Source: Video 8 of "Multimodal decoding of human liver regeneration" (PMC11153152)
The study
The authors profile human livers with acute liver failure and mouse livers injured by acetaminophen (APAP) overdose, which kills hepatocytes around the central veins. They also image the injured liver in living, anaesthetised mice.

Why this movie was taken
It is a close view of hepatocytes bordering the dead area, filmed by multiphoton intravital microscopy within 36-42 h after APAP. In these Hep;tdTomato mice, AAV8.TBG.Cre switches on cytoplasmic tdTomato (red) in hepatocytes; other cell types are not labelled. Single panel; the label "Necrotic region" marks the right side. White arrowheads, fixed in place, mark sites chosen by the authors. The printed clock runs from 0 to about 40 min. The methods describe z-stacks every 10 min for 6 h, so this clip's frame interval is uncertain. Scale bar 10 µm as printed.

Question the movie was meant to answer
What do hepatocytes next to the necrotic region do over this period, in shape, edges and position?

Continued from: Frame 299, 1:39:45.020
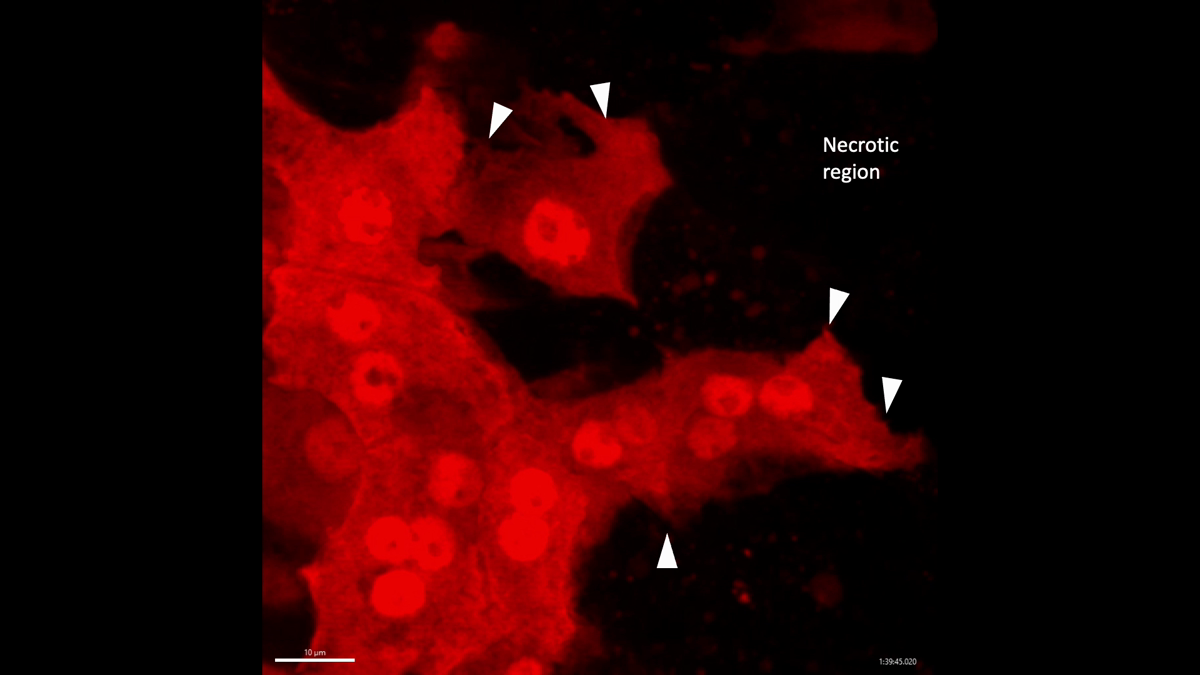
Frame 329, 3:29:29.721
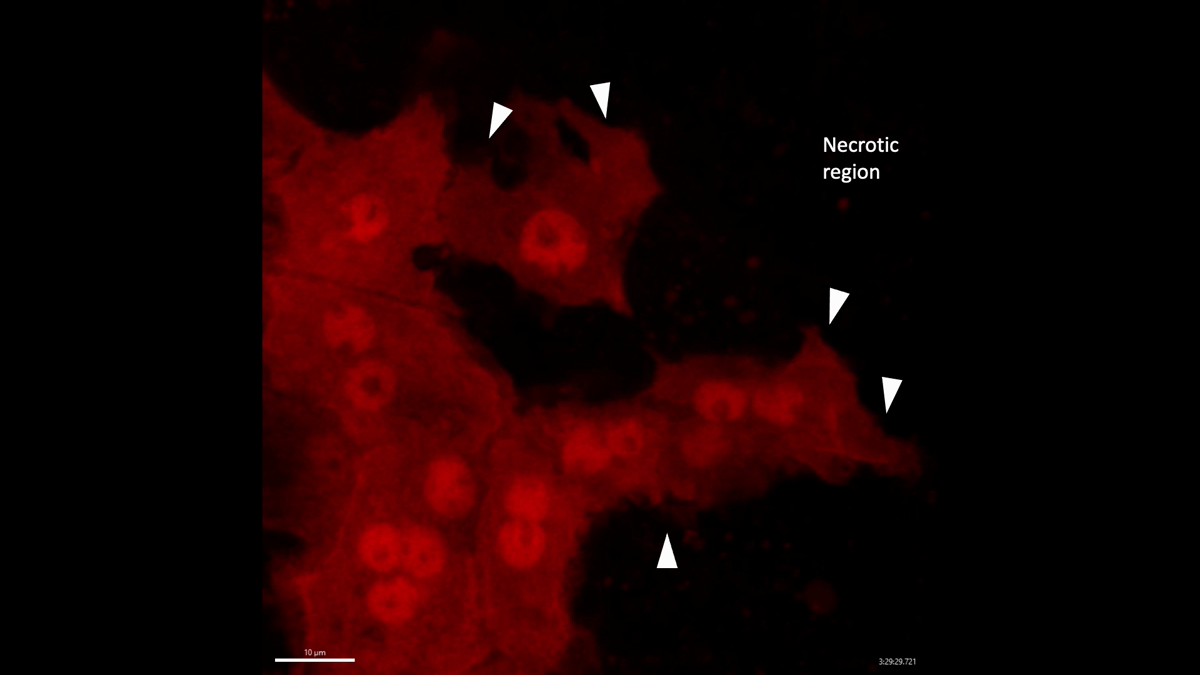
The surviving hepatocytes are replaying the holding phase: front cells remodel while the tissue behind stays joined, and none is seen dividing. In the study's wider data, wound closure precedes hepatocyte proliferation, which fits a border changing by shape rather than cell number. The one change in cell number is a loss: the hepatocyte across the wound goes dark between 3:10 and 3:20, probably by lysis.

Behind the front, the thin dark seam between the upper hepatocyte's neighbour and the cell below persists throughout. It is probably their shared lateral border, where two membranes exclude tdTomato. A stable border here, while lobes and slits change nearer the wound, would give leading cells an anchor.

The nuclei of those two rear cells turn from nearly solid discs into notched or cross-shaped outlines by 2:40. They hold their places and their cells stay intact, so fragmentation or mitosis is unlikely. Dark nucleoli are probably being revealed by a shallower cut and by less saturated signal. The nucleus of the dim cell at the far edge largely vanishes between 3:20 and 3:30, again supporting a focal step then.

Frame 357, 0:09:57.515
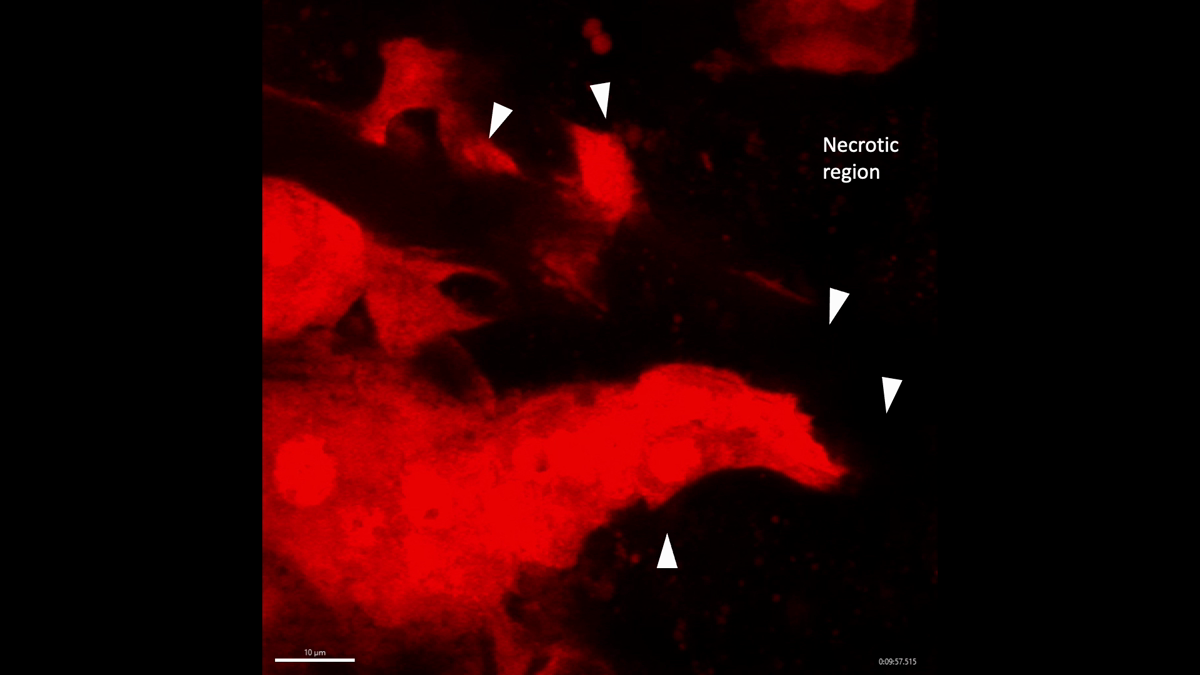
The leading hepatocytes again close the cycle by remodelling a held edge, with no division and no further lysis visible. Behind them, the seam that persisted until 3:29 now changes: it fades, opens around 4:00 into a dark slit about 3 µm long, and is barely visible by 4:19. It may be a bile canaliculus, the narrow channel neighbouring hepatocytes form between them, passing through the imaged plane; a changing cell contact is less likely because both cells stay put. A fine curved line also emerges between the upper hepatocyte and its neighbour by 4:39, fitting two closely apposed cells rather than one.

After the clock restarts, the arm's tip shifts 3-4 µm between 0:00 and 0:10, but so do the separate hepatocyte across the wound, a fleck of necrotic debris and the end of the upper cell's strand. Unconnected structures moving together indicate tissue displacement, so these ten minutes give no evidence of protrusion.

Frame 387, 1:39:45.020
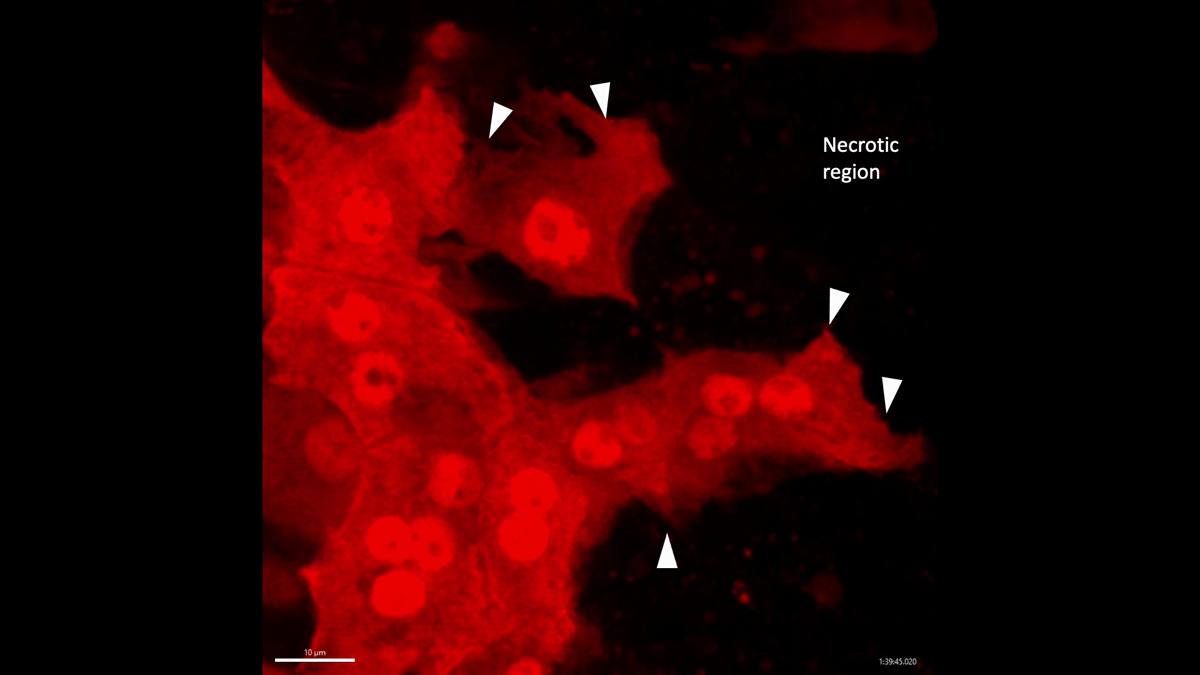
The leading hepatocyte may be extending its cytoplasm ahead of its nuclei, and this replay of the early period gives a fairer estimate of how far. Between 0:20 and 1:40 the arm's tip moves about 8 µm, but a nucleus in the arm, one well behind it and a piece of necrotic debris all move 2-3 µm. That equal movement marks tissue displacement and leaves about 5 µm for the edge itself.

The two nuclei nearest the tip keep their spacing of about 7-8 µm from 0:50, while the tip draws roughly 2 µm farther from them, mostly by 1:20. A growing edge with nuclei held behind it would fit actin-driven spreading, although the depth change could still enlarge that small gain.

Behind the upper hepatocyte, a forked process borders a dark oval space several micrometres wide through 1:40. It may border a sinusoid or an unlabelled cell.

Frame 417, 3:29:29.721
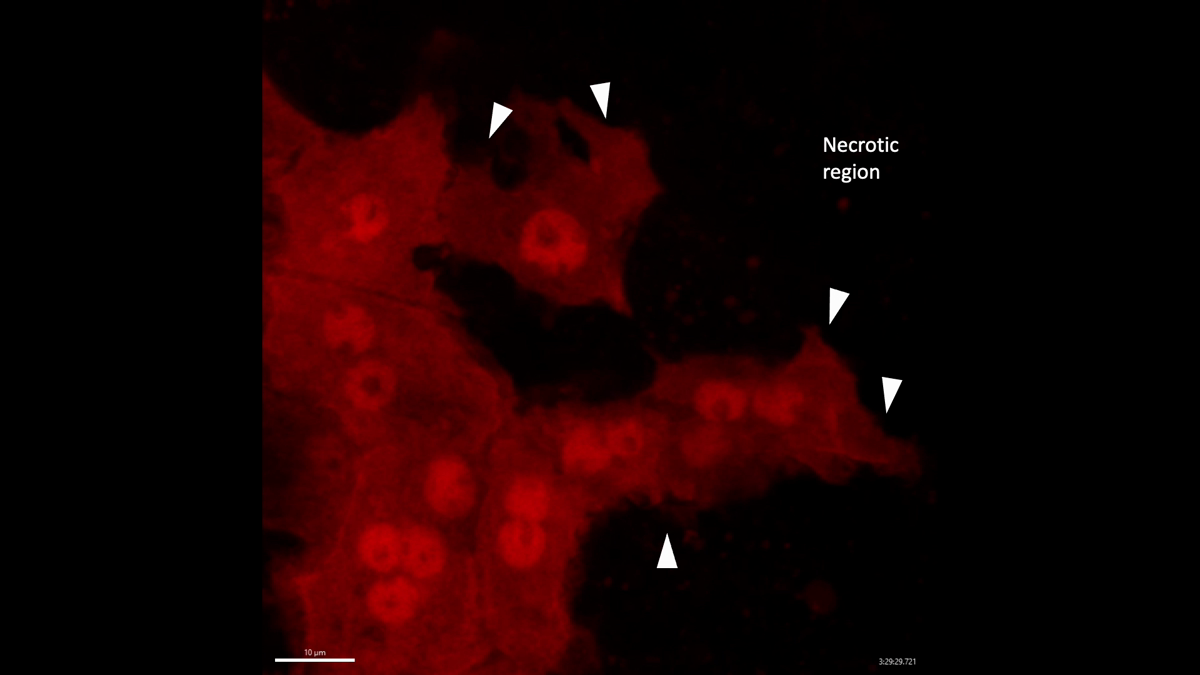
The leading hepatocytes hold their border while thin extensions behind them disappear from the imaged plane, as in earlier passes. The forked process behind the upper hepatocyte goes in two steps: its lower branch and the sheet beside it largely vanish between 2:20 and 2:40, while a short hook remains until 3:20 and is gone by 3:29. The first loss could be real withdrawal, since nearby nuclei keep their places, though gradual focal change could mimic it. The second coincides with a focal step that dims other structures. With them out of view the dark oval merges with the larger gap, which does not settle whether it was a separate sinusoid.

Nuclei still outshine the cytoplasm at 3:29 despite overall dimming. Soluble tdTomato probably enters the nucleus, while mitochondria, ER and glycogen exclude it from much of the cytoplasm. That preserved contrast, with intact cell outlines, argues against rupture in the front cells. The hepatocyte across the wound is the contrasting case: it loses its whole signal between 3:10 and 3:20, as a lysed cell would.

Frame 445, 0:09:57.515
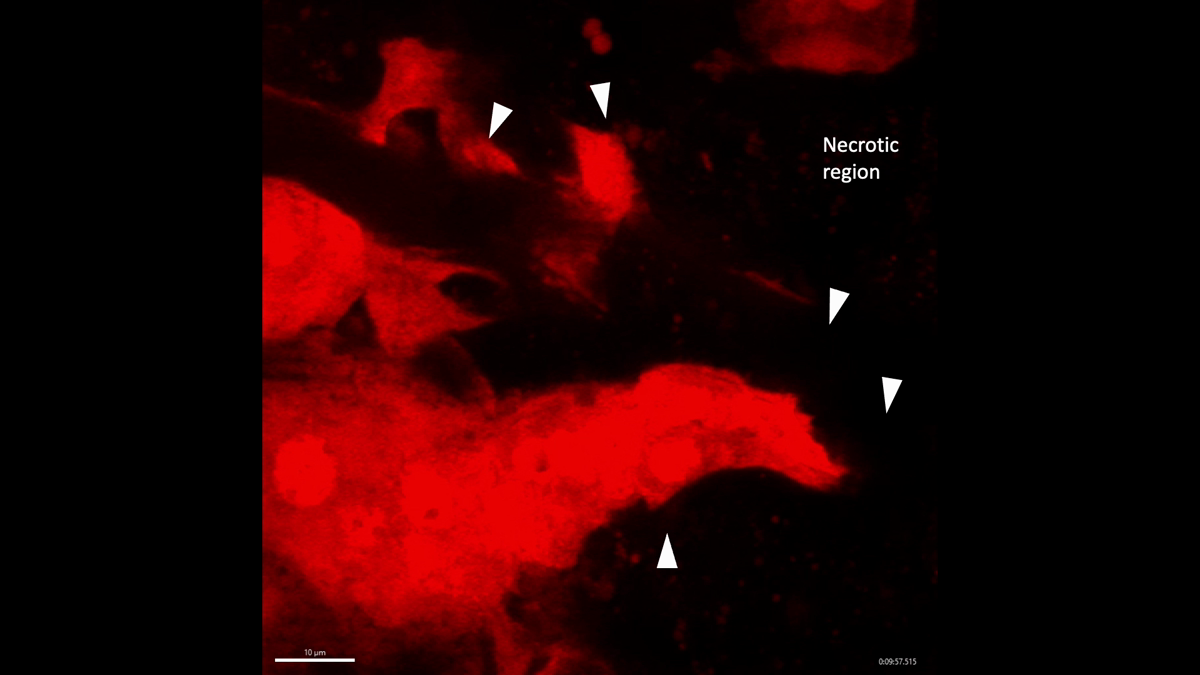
The leading hepatocytes keep one protrusion while reworking another on the same arm. From 3:29 to 4:39 the tip frays, becomes a narrow tongue by 4:19 and refills to about its starting position, whereas the upper corner spike stays within roughly 1-2 µm of its place. The margin between them draws back about 3 µm by 4:19 and partly recovers. The spike may be better anchored, perhaps by adhesion to matrix left in the dead area, while actin turnover continues at the tip; no adhesion marker tests this. The two nuclei nearest the tip remain side by side, so this is edge remodelling without whole-cell advance.

The hook behind the upper hepatocyte returns by 3:39 in its former place, so its absence at 3:29 was focal. The sheet partly encloses the dark space again at 3:59, then recedes by 4:19, so a separate sinusoid there remains possible.

The clock then restarts; the brighter tdTomato is replay, not renewed expression.

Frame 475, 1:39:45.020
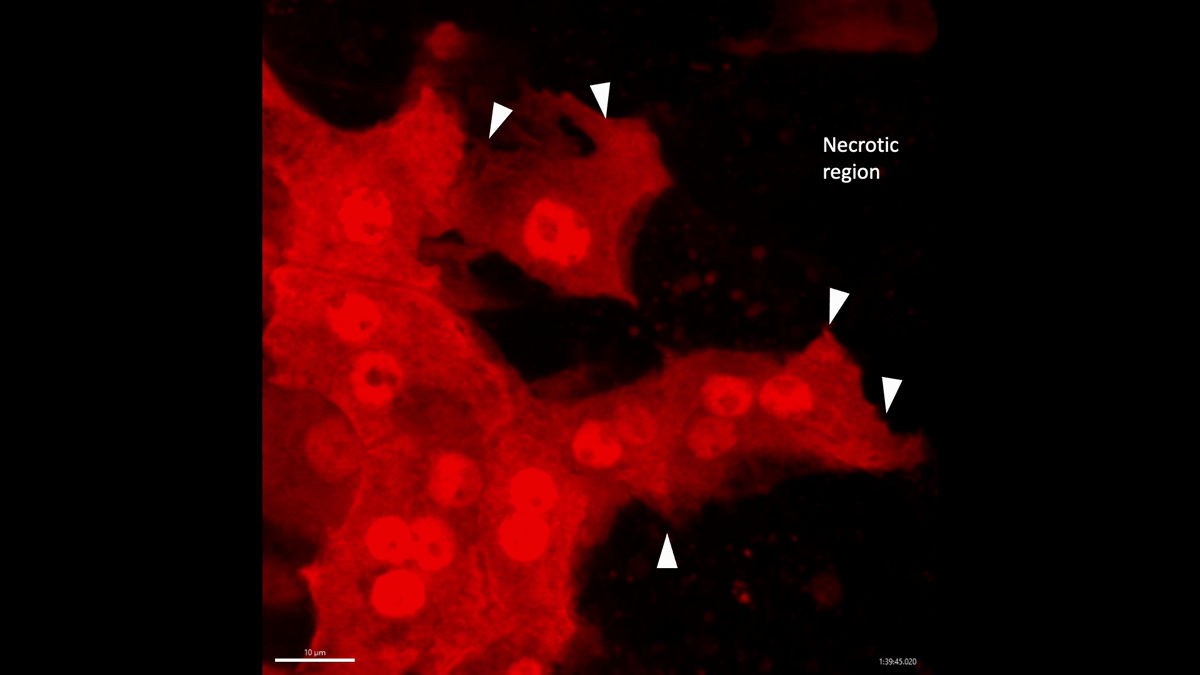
The leading hepatocytes may be under tension at their edges as well as extending them. The upper hepatocyte's wound-facing margin bows inward between two sharp corners, a shape already visible at 0:20 and kept through 1:40 as its nucleus comes into view. In cultured cells, such inward arcs span adhesive anchor points, with contractile actomyosin along the edge balanced by tension in the cortex (PMC8391736). The arm's end takes a similar form by about 1:00, with its upper spike and lower tip projecting beyond the edge between them. No myosin or adhesion marker tests this, and a passive shape remains possible.

Between 1:00 and 1:20 the spike rises 2-3 µm, but nearby nuclei and debris move almost as far, so its own growth is about 1 µm. On the opposite flank, a faint lobe reaches further into the dead area by 1:40, against that shared movement, so flank activity begins as the tip's advance is ending, although focus could reveal a thin edge.

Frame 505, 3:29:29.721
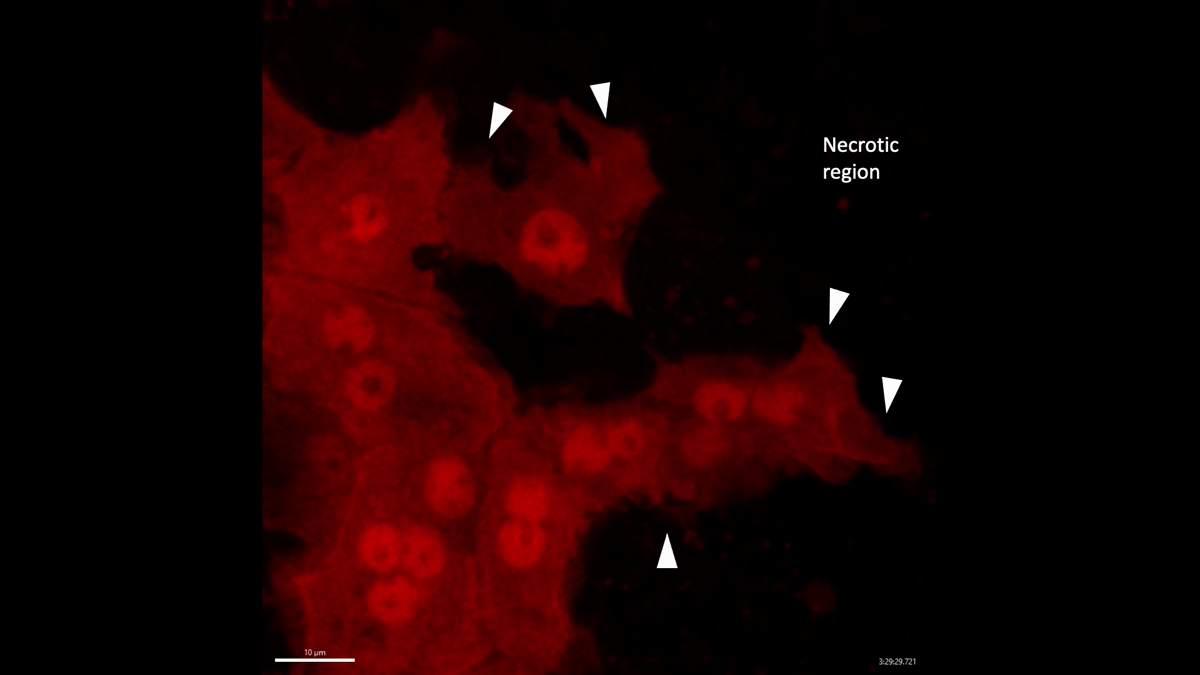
The leading hepatocytes hold their border while keeping a stable curved outline. The upper hepatocyte's inward-bowed margin keeps its two corners from 1:40 to 3:29, and corners and nucleus shift together by roughly 1 µm. An arc that neither deepens nor relaxes fits cortical tension balanced by anchored corners, but it could also be a passive shape.

That cell's opposite margin is less stable. An elongated dark opening near its outer end persists throughout and moves with the cell, whereas the rounded bay farther back appears around 2:40 and gains a faint rim by 3:29. The lasting opening may be a gap between thin processes or an unlabelled cell; the later bay could also come from focus. Beside the opening, a short bright line forms in the outer corner from about 2:30, perhaps a fold or the edge of an overlapping cell.

At the arm's base, a curved border around two nuclei becomes clearer by 2:40, supporting one binucleate hepatocyte there. The nuclei stay side by side, so this part of the arm's support does not advance. Across the wound, the separate hepatocyte again vanishes between 3:10 and 3:20.

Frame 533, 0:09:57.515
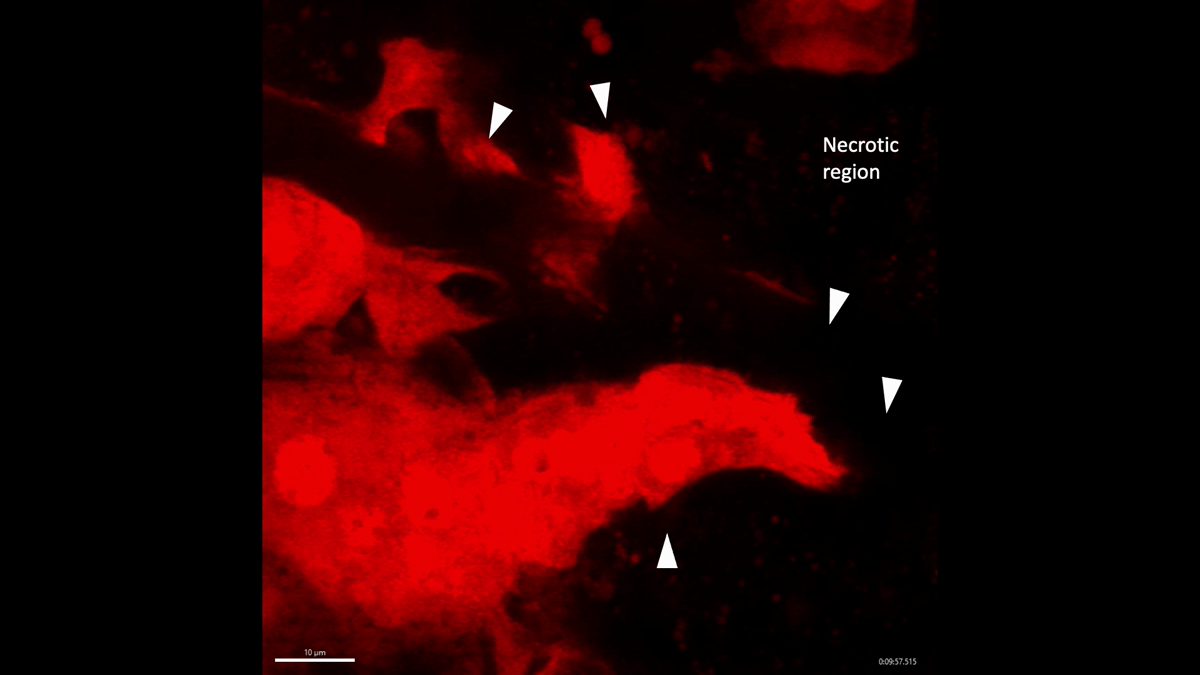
The leading hepatocytes keep their curved border to the end of the recording, with no net gain at the arm's tip. The upper hepatocyte's inward arc and both its corners stay in place from 3:29 to 4:39 while the arm's tip frays and refills. Adjacent border cells therefore differ in edge turnover, perhaps because their attachments differ.

A round speck about 2 µm wide lies in the dark gap from 3:59, much like one seen there before 3:29. It moves about 6 µm by 4:29 and roughly 3.5 µm back by 4:39, while the upper hepatocyte's nucleus stays within about 1 µm. Such independent movement marks a loose hepatocyte fragment, drifting in fluid or carried by an unlabelled phagocyte, though the speck could also be more than one body.

The clock then restarts. By 0:10, two touching round bodies, each about 2.5 µm across, are visible beyond the upper hepatocytes. They are too small for hepatocyte nuclei and probably fragments of dying hepatocytes, though autofluorescence is possible. The upper cell's strand loses its middle but keeps its far end, which favours a focal change over retraction.

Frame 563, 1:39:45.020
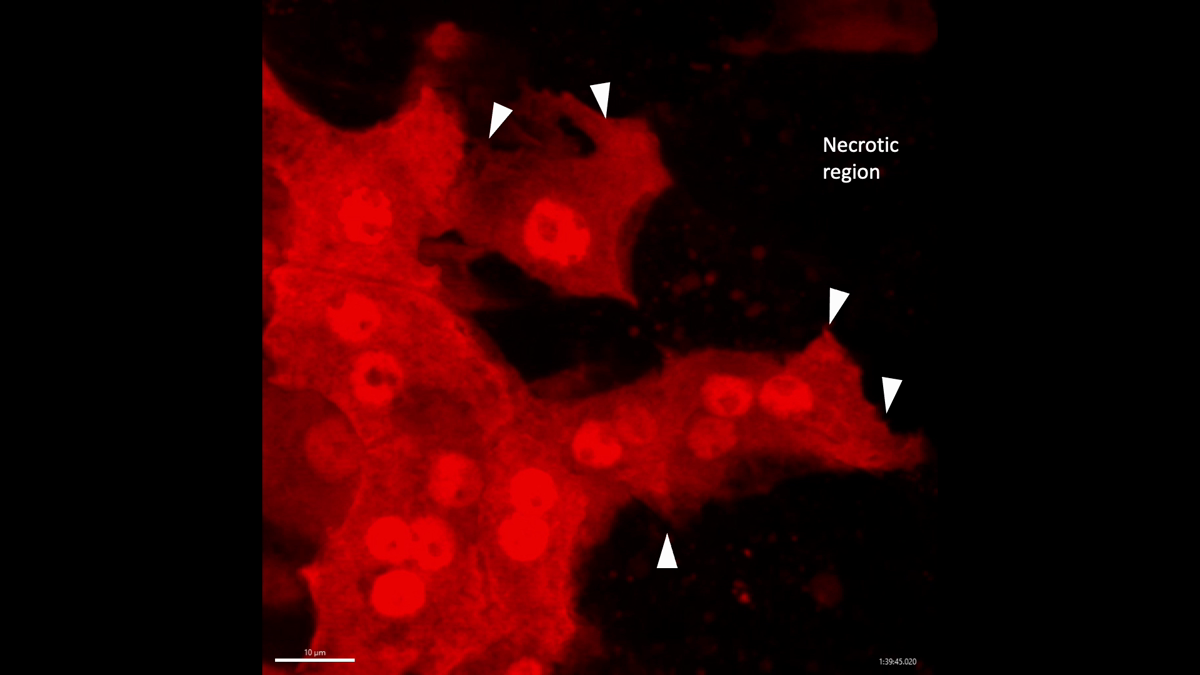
The surviving hepatocytes border the wound as a layered tissue, and this replay shows the imaged plane passing from one layer into another. One hepatocyte behind the arm has a bright nucleus with clear nucleoli at 0:20-0:50, which fades steadily to a blurred disc by 1:40 while nuclei around it sharpen. Its dimness therefore probably means it lies mostly above or below the plane, not that it makes little tdTomato or is dying. Stacked cells could supply the front with anchorage and cytoplasm that a single plane misses, and they add uncertainty to the arm's apparent 8 µm advance.

By 1:40 the upper hepatocyte shows one nucleus about 8 µm wide, while most others are about 6 µm, smaller than my first estimate. That difference would fit a polyploid hepatocyte, common in adult mouse liver, although spreading can also flatten and widen a nucleus. Neither points to recent division, and no mitosis is visible.

